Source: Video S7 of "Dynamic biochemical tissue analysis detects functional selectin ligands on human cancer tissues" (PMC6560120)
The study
Selectins are adhesion molecules of activated endothelium, platelets and leukocytes. The authors perfuse microspheres coated with a selectin or antibody ("probes") over human tissue sections in a parallel plate flow chamber, to test for selectin ligands under defined wall shear stress. They compare this with static immunostaining.

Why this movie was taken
It is one of the colon cancer samples tested with P-selectin probes. The tissue is a fixed, paraffin-embedded, deparaffinized section of human colon mucinous adenocarcinoma (T4N2M0); it is not living. The probes are 10 µm polystyrene microspheres coated with human P-selectin-Fc chimera; they appear as dark circles. For the matching figure, probes were perfused at 250,000 per mL and 0.50 dyne/cm². Single greyscale panel, inverted microscope, no fluorescent marker. Videos for counting were captured at 10 frames per second, but the frame interval of this file is not confirmed. No clock or scale bar is visible; flow direction is not stated. Control probes and EDTA are not part of this movie.

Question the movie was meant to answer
Do P-selectin-coated probes interact with this tissue under flow, and if so, where and how?

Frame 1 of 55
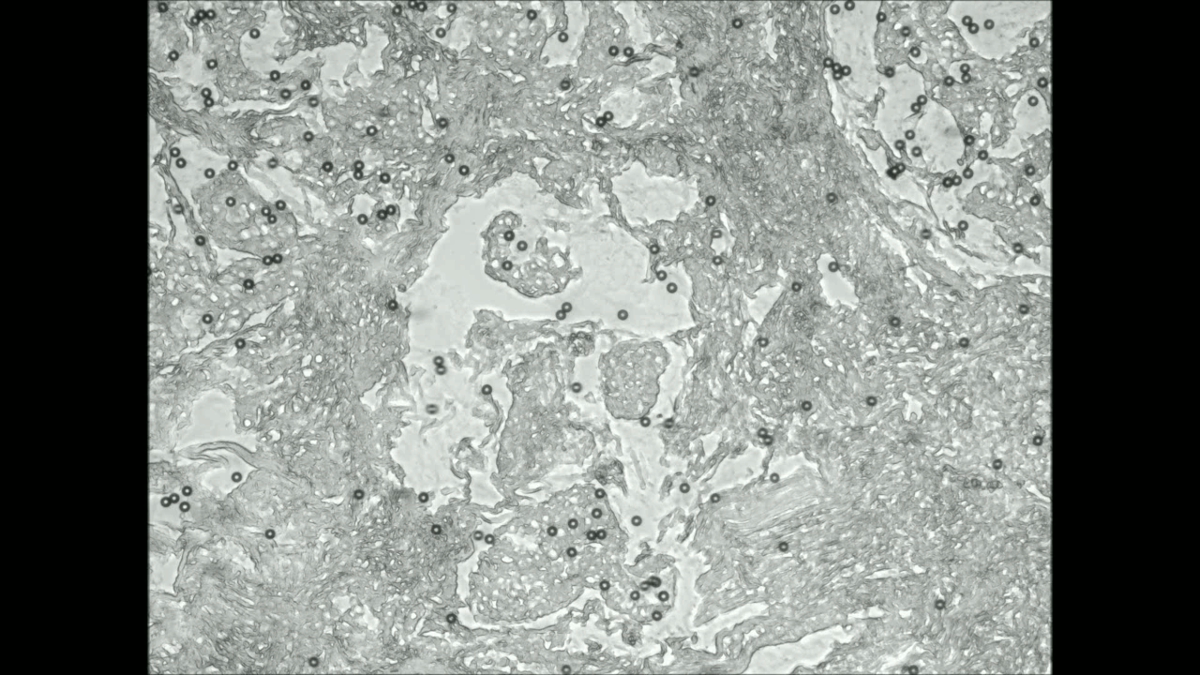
This section preserves the architecture of a mucinous colon carcinoma: nests and strips of tumour epithelium lie in or beside pale spaces, probably mucin pools, divided by denser fibrous stroma. The cells are fixed and cannot respond, so any interaction depends on the glycans and proteins that survived processing.

In living vessels, P-selectin on activated platelets and endothelium uses its calcium-dependent lectin domain to bind sialylated, fucosylated and often sulfated glycans on protein scaffolds. Its bonds form and break quickly, so cells can tether and roll under shear; human HT29 colon carcinoma cells do so on P-selectin, and mice lacking E- and P-selectin develop 84% fewer lung metastases from them (PMC2822933). Here the geometry is inverted: P-selectin rides on the microspheres, and flow tests whether tissue ligands can catch and hold them.

Probes are already abundant at the tissue surface. They crowd the nests and pale spaces toward both ends of the section; centrally, three lie on the island within the large space and about seven on the nest well below it, while the oval nest between them has none on its surface. Much of the fibrous stroma carries fewer. A few images are doubled or smeared, which marks probes in motion, but a crisp image does not prove that a probe is stationary. One frame cannot separate rolling, firm arrest and settling, and without the controls, position alone does not establish selectin-specific binding.

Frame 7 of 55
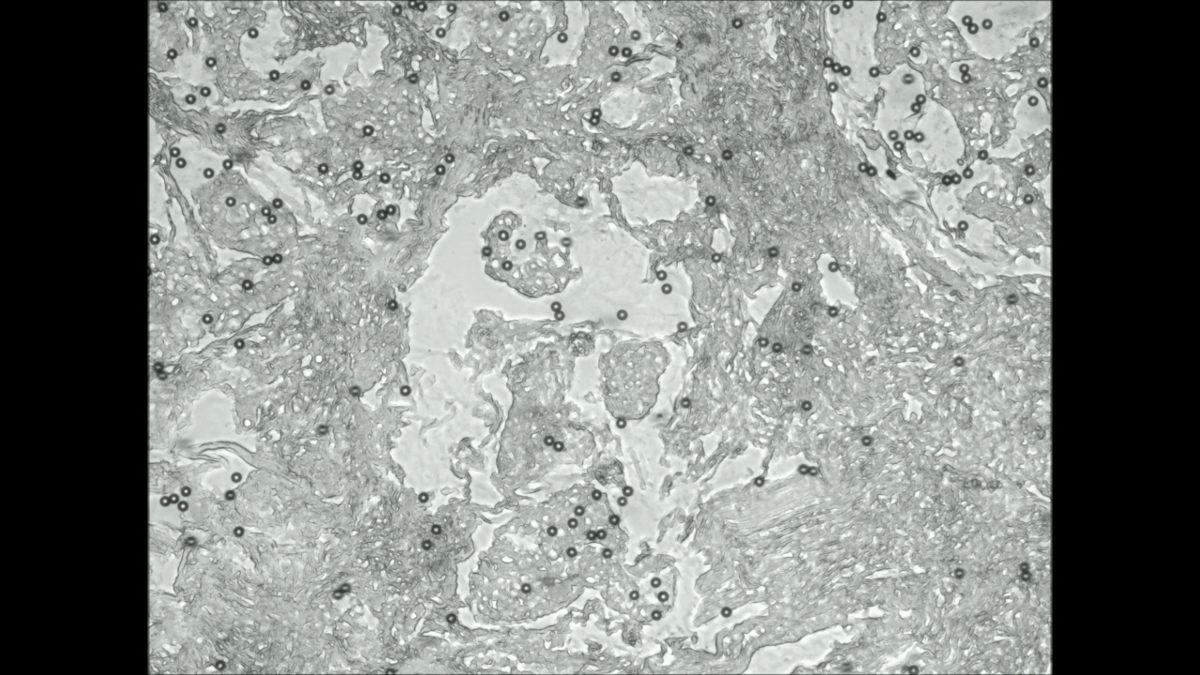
The tumour section is sorting the P-selectin probes by how long it holds them. Across the section, about three in five of the probes followed since the start have shifted less than half a diameter. Several on the lower epithelial nest have not moved, while a neighbour creeps a diameter or two across it. One probe just off the nest slows as it reaches the epithelium. Meanwhile other probes stream past in one shared direction, which gives the flow: a tumbling doublet covers just under four probe diameters per frame over stroma and space, then brakes to about two on the tall epithelial strip.

Slow, continuous travel fits rolling, in which new P-selectin–ligand bonds form at the leading edge as trailing ones break; the stationary probes probably have enough bonds to resist the drag. Contact with epithelium does not guarantee capture, since one probe crosses the island in the large space at nearly unchanged speed. Ligand is probably patchy, or that probe rode too high to bind. Some probes also stay put in pale spaces, where retained mucin or nonspecific sticking could hold them.

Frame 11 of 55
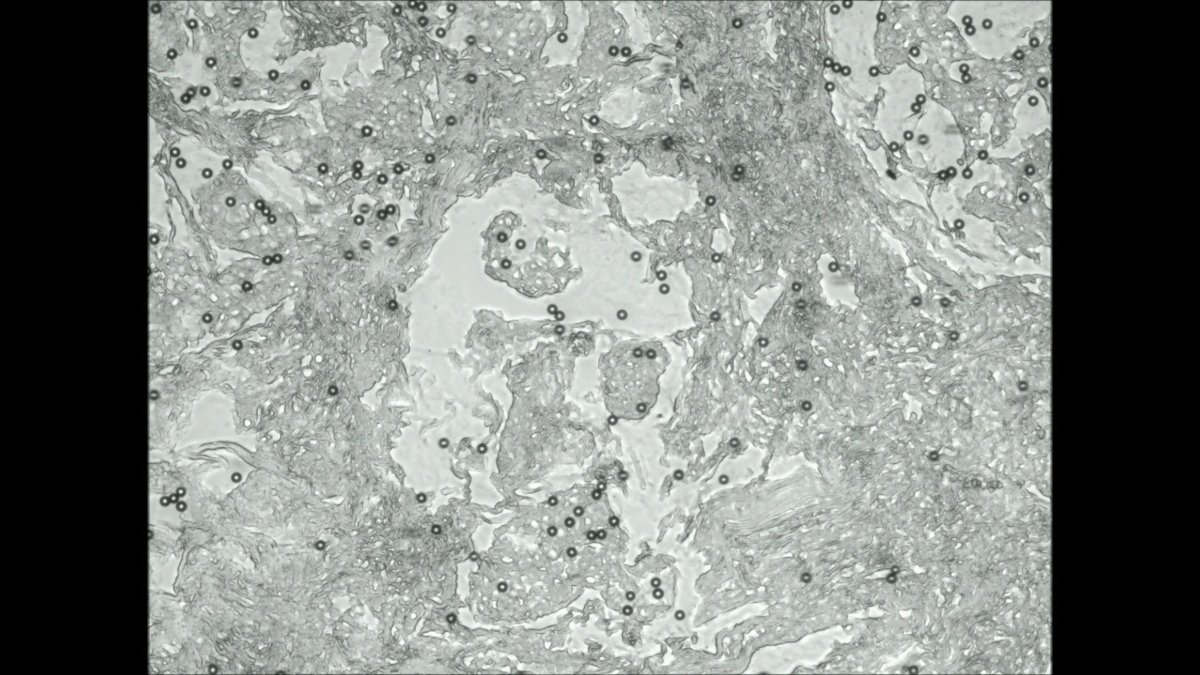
The oval epithelial nest below the large space now brakes arriving probes. A linked pair, a newcomer that entered from upstream and not the doublet seen earlier, travels four to five probe diameters per frame until it reaches the nest margin, then only about two per frame on the epithelium. A single probe pauses for a frame at the nest's margin, then crosses its lower end at one to one and a half diameters per frame, and another creeps about one diameter along its edge. This fits short-lived P-selectin bonds, although surface relief could also add drag.

Capture is reversible: the earlier doublet comes apart on the neighbouring epithelial strip, one member briefly pausing, and both move on into pale space. Most probes on the lower nest hold, as do three on the island.

Within the large space, one probe keeps a steady three diameters per frame past a probe that stays put, so pale areas are not a uniform trap. Several probes at stromal sites also stay fixed, so arrest alone cannot identify selectin ligand.

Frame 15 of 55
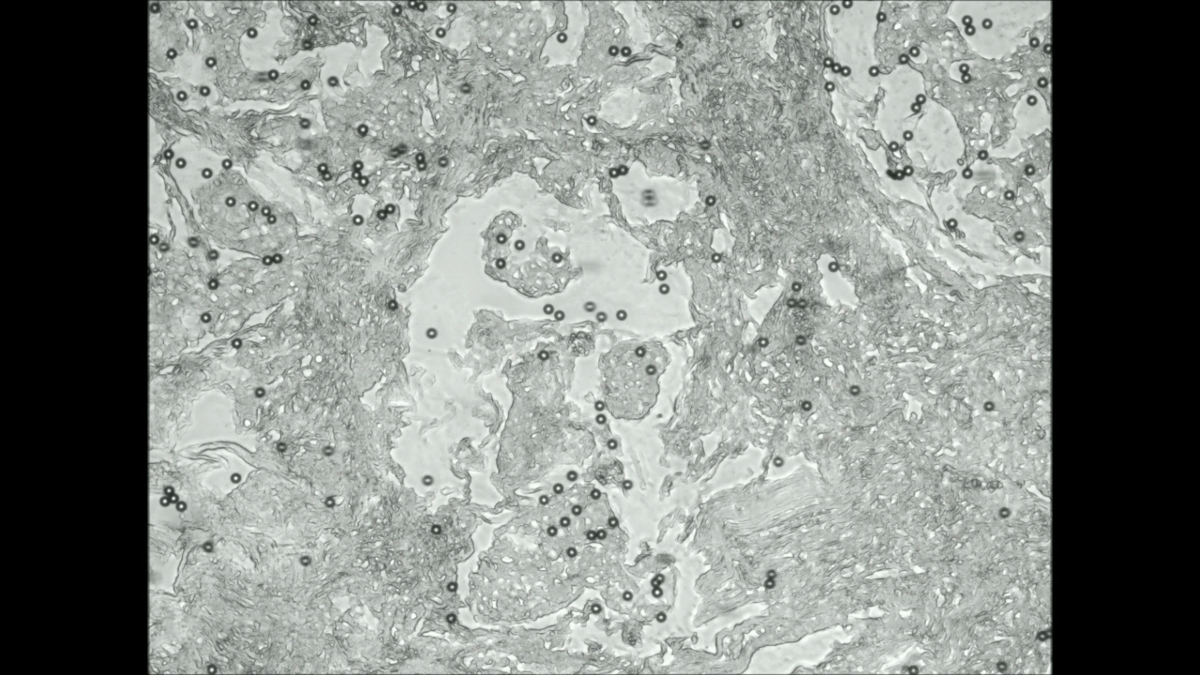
The tumour epithelium now converts passing probes into slow or stopped ones. A probe crossing the large space at about three diameters per frame reaches the island and brakes at once, to just over one diameter and then under half, as expected if P-selectin bonds accumulate after the first tether. An earlier probe crossed this island freely, so capture there is hit-or-miss.

The oval nest can also arrest probes. The linked pair splits on it: the trailing probe slows to about one diameter per frame, then holds still through three frames, while its partner moves on at two to three and slows only after reaching the next epithelial strip. Another probe creeps across the nest's lower end at about one diameter per frame, which fits rolling.

Most probes on the lower nest hold, and others creep along its upper margin. Yet one probe crosses the thin strip below the island at a steady three diameters per frame, so epithelial contact alone is not enough. Fixed probes in stroma and pale space keep nonspecific sticking possible.

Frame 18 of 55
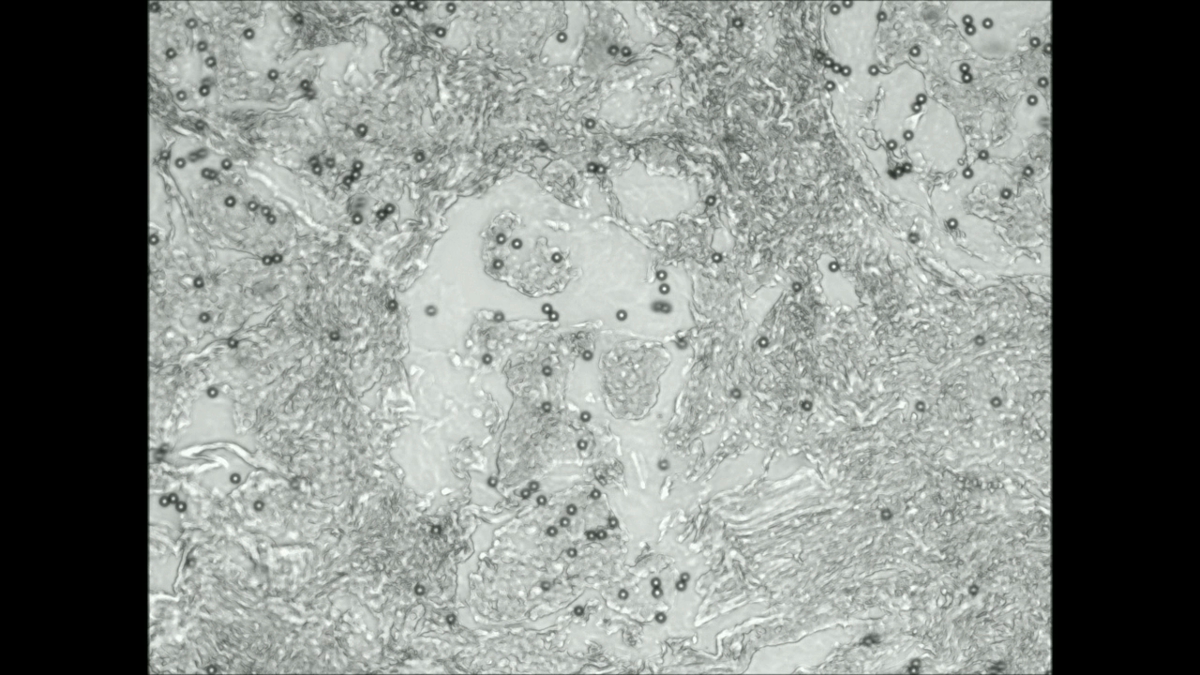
The bonds holding P-selectin probes on this tumour are finite, so a caught probe can also be lost. The probe stopped on the oval nest slips about one diameter, then leaves at about two per frame. A second probe crosses that nest at a steady three or so diameters per frame, leaving it empty. Drag probably broke the first probe's few bonds faster than new ones formed.

The island and the body of the lower nest retain probes better. Four now sit on the island, two of them inching forward before stopping, and most on the lower nest hold. Its upper edge lets go, however: one probe leaves there at about two and a half diameters per frame and two more slip toward its downstream margin. More accessible ligand on the nest's surface is a plausible reason for the difference.

In the large space, two probes glide at constant, different speeds past others held at its lower border. Two more creep through the pale gap beside the oval nest, where residual mucin or nonspecific drag could slow them. The coarser tissue texture is a focus change.

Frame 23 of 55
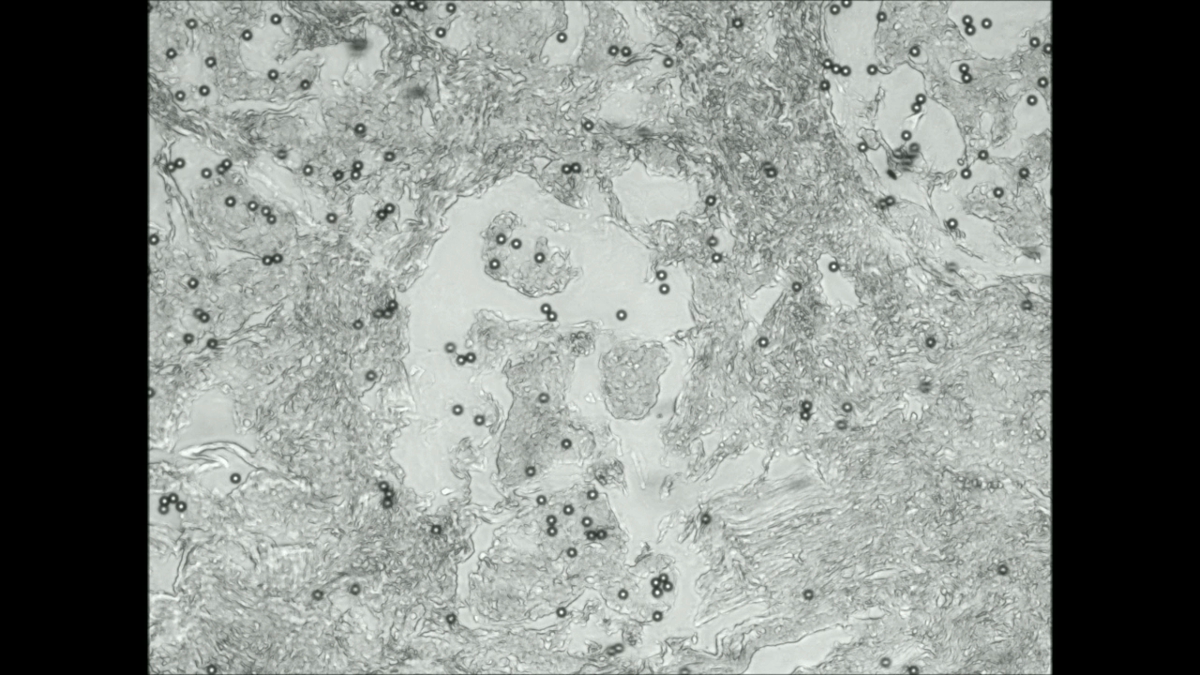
The epithelial strip below the island now shows how briefly P-selectin bonds can hold a probe. One probe slows crossing it, stalls for a frame at the downstream edge, then resumes about two diameters per frame over pale space. A second doubles its speed partway across, from just over one to about two and a half diameters per frame, while a third creeps only about one and a half diameters in five frames. Another crosses at a steady three to four, so reactive sites are probably patchy.

On the island three probes hold, while the fourth rests, slips forward and nearly stops again, as if old bonds broke and new ones formed.

Other arrests are ambiguous. In pale space beyond the strip one probe stops and another slows up against it; beside the lower nest, on a small nest just upstream of it, a moving pair halts beside a held pair. Retained mucin, nonspecific sticking or simple obstruction could explain these. A defocused doublet, probably riding above ligand reach, crosses the large space at about five diameters per frame.

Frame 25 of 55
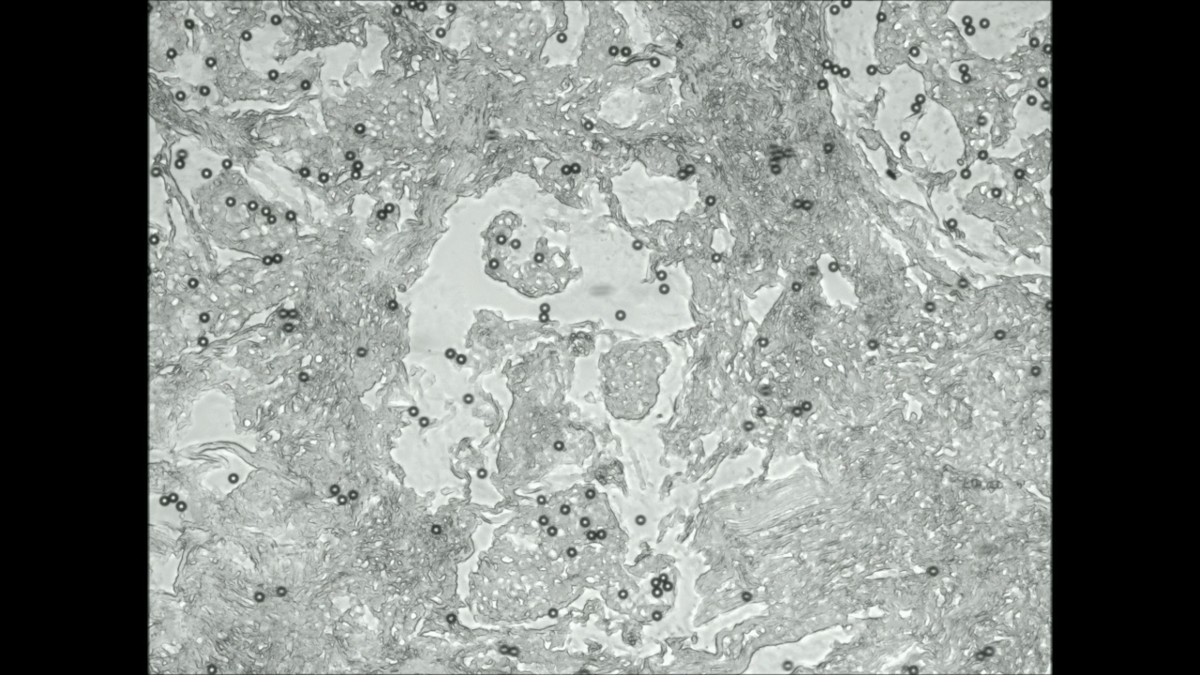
The tumour is holding some P-selectin probes through slow, renewable contact, and the epithelial strip below the island can do this too. One probe slips just under a diameter on the strip and then stops, while another leaves its upper part at three and a half to four diameters per frame, so ligand access probably varies within a single strip. On the lower nest most probes hold; one inches forward by less than a diameter over two frames, and another creeps similarly along the lower edge, as expected if bonds break and re-form at nearly equal rates. All four island probes hold.

The stop in pale space beyond the strip now looks partly mechanical: the leading probe stays fixed, while the one stalled against it slides around and moves on. A pair at the large space's lower border behaves similarly, one probe pivoting slowly past the other.

A defocused clump crosses the stroma at about six diameters per frame, probably above ligand reach, so its passage does not test whether the stroma binds.

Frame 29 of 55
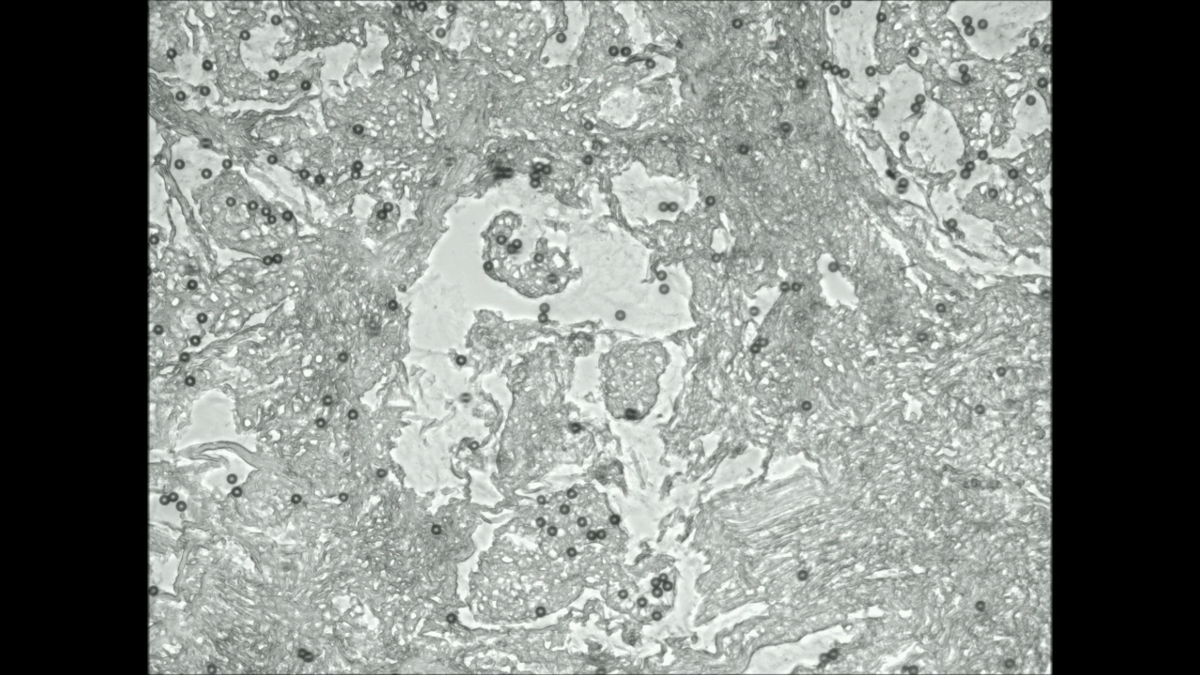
The tumour can lose P-selectin probes when moving probes strike held ones. A pair stayed fixed on the tissue above the large space until a tumbling doublet and the fast, defocused clump reached it together. One frame later it was gone, and a four-probe group lay about three diameters downstream, probably the pair and doublet together. The impact or added drag may have broken the pair's bonds.

The lower nest still catches and slows probes. One arriving from the pale gap stops at its upstream margin, another creeps about two diameters along its upper edge in four frames, and most others hold, consistent with rolling and firm adhesion.

The island remains selective: a probe crosses most of it at over three diameters per frame, slowing clearly only as it meets a held probe, so contact may explain the braking. A resident probe slips about half a diameter. A doublet, newly paired over stroma, reaches the oval nest without obvious slowing yet.

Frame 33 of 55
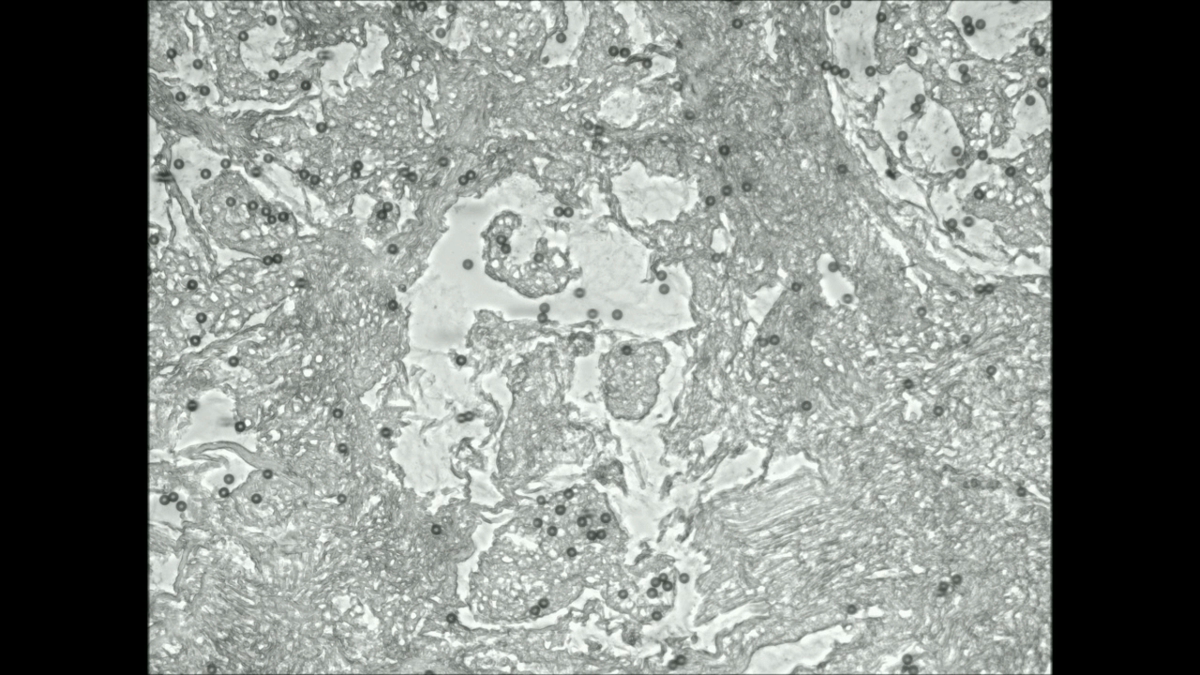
P-selectin contacts on this tumour are failing in some places and re-forming in others. The four-probe group above the large space separates into two pairs, supporting the idea that a moving doublet had joined the dislodged pair. One pair travels on at three to four diameters per frame; the other nearly halts on tissue at the space's upper rim. Dislodgement is therefore not always final, although friction or nonspecific sticking could also stop the pair.

The island loses one resident: a probe at its downstream edge drifts about two diameters into pale space, while three remain, one inching forward. The fast probe that braked against a resident resumes over three diameters per frame, consistent with obstruction rather than firm bonding.

The lower nest keeps most probes, with one creeping about a diameter in four frames. In contrast, the doublet crosses the oval nest and neighbouring strip at a steady four to four and a half diameters per frame, so even two linked probes can pass without detectable capture.

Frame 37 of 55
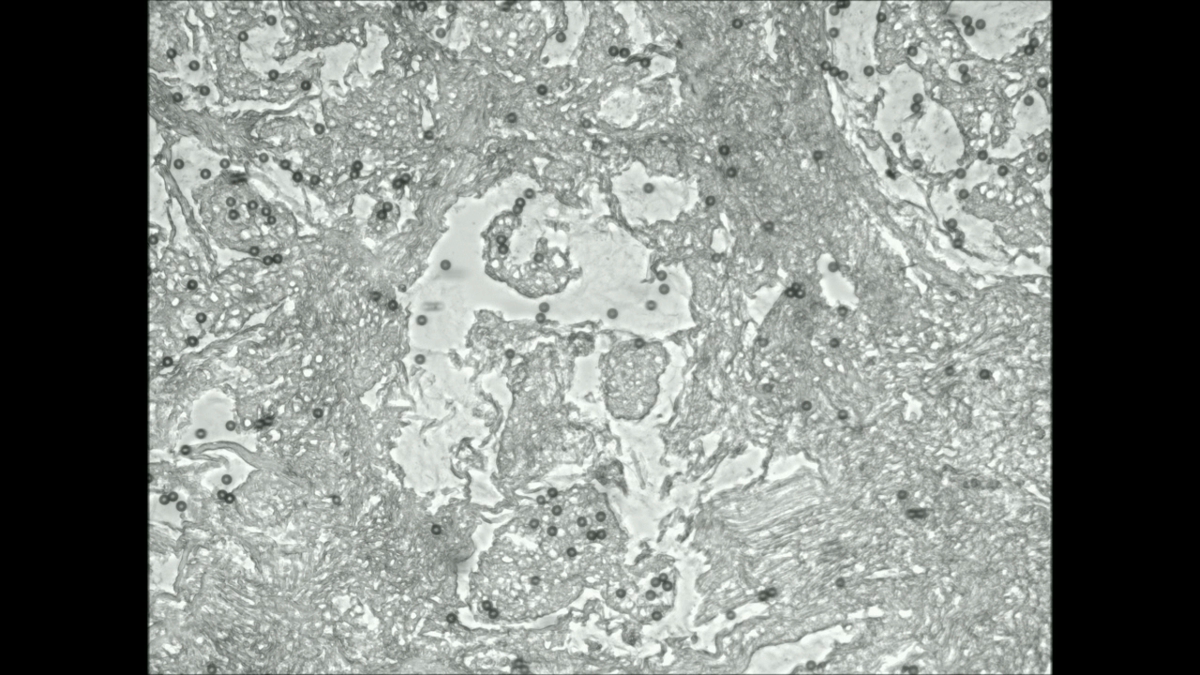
The tumour is losing P-selectin probes without obvious collisions, as expected when a few short-lived bonds fail under steady drag. The pair that nearly halted at the large space's upper rim moves off, and a probe fixed in pale space beyond the epithelial strip lets go after three still frames and speeds up. On the nest at the far downstream side, one of five probes inches forward, passes its held neighbours, then jumps about three diameters; the other four hold.

The island keeps its three residents, and a pair reaching its upper rim slows almost to a stop, yet another probe skims its lower margin at nearly five diameters per frame. The probe it lost earlier creeps only about two diameters in four frames across pale space where others do four to five, so residual mucin or nonspecific contact probably drags on it. On the lower nest most hold, while two along its lower edge advance about five diameters. One probe also creeps over tissue outside the nests, so slow travel is not unique to tumour epithelium.

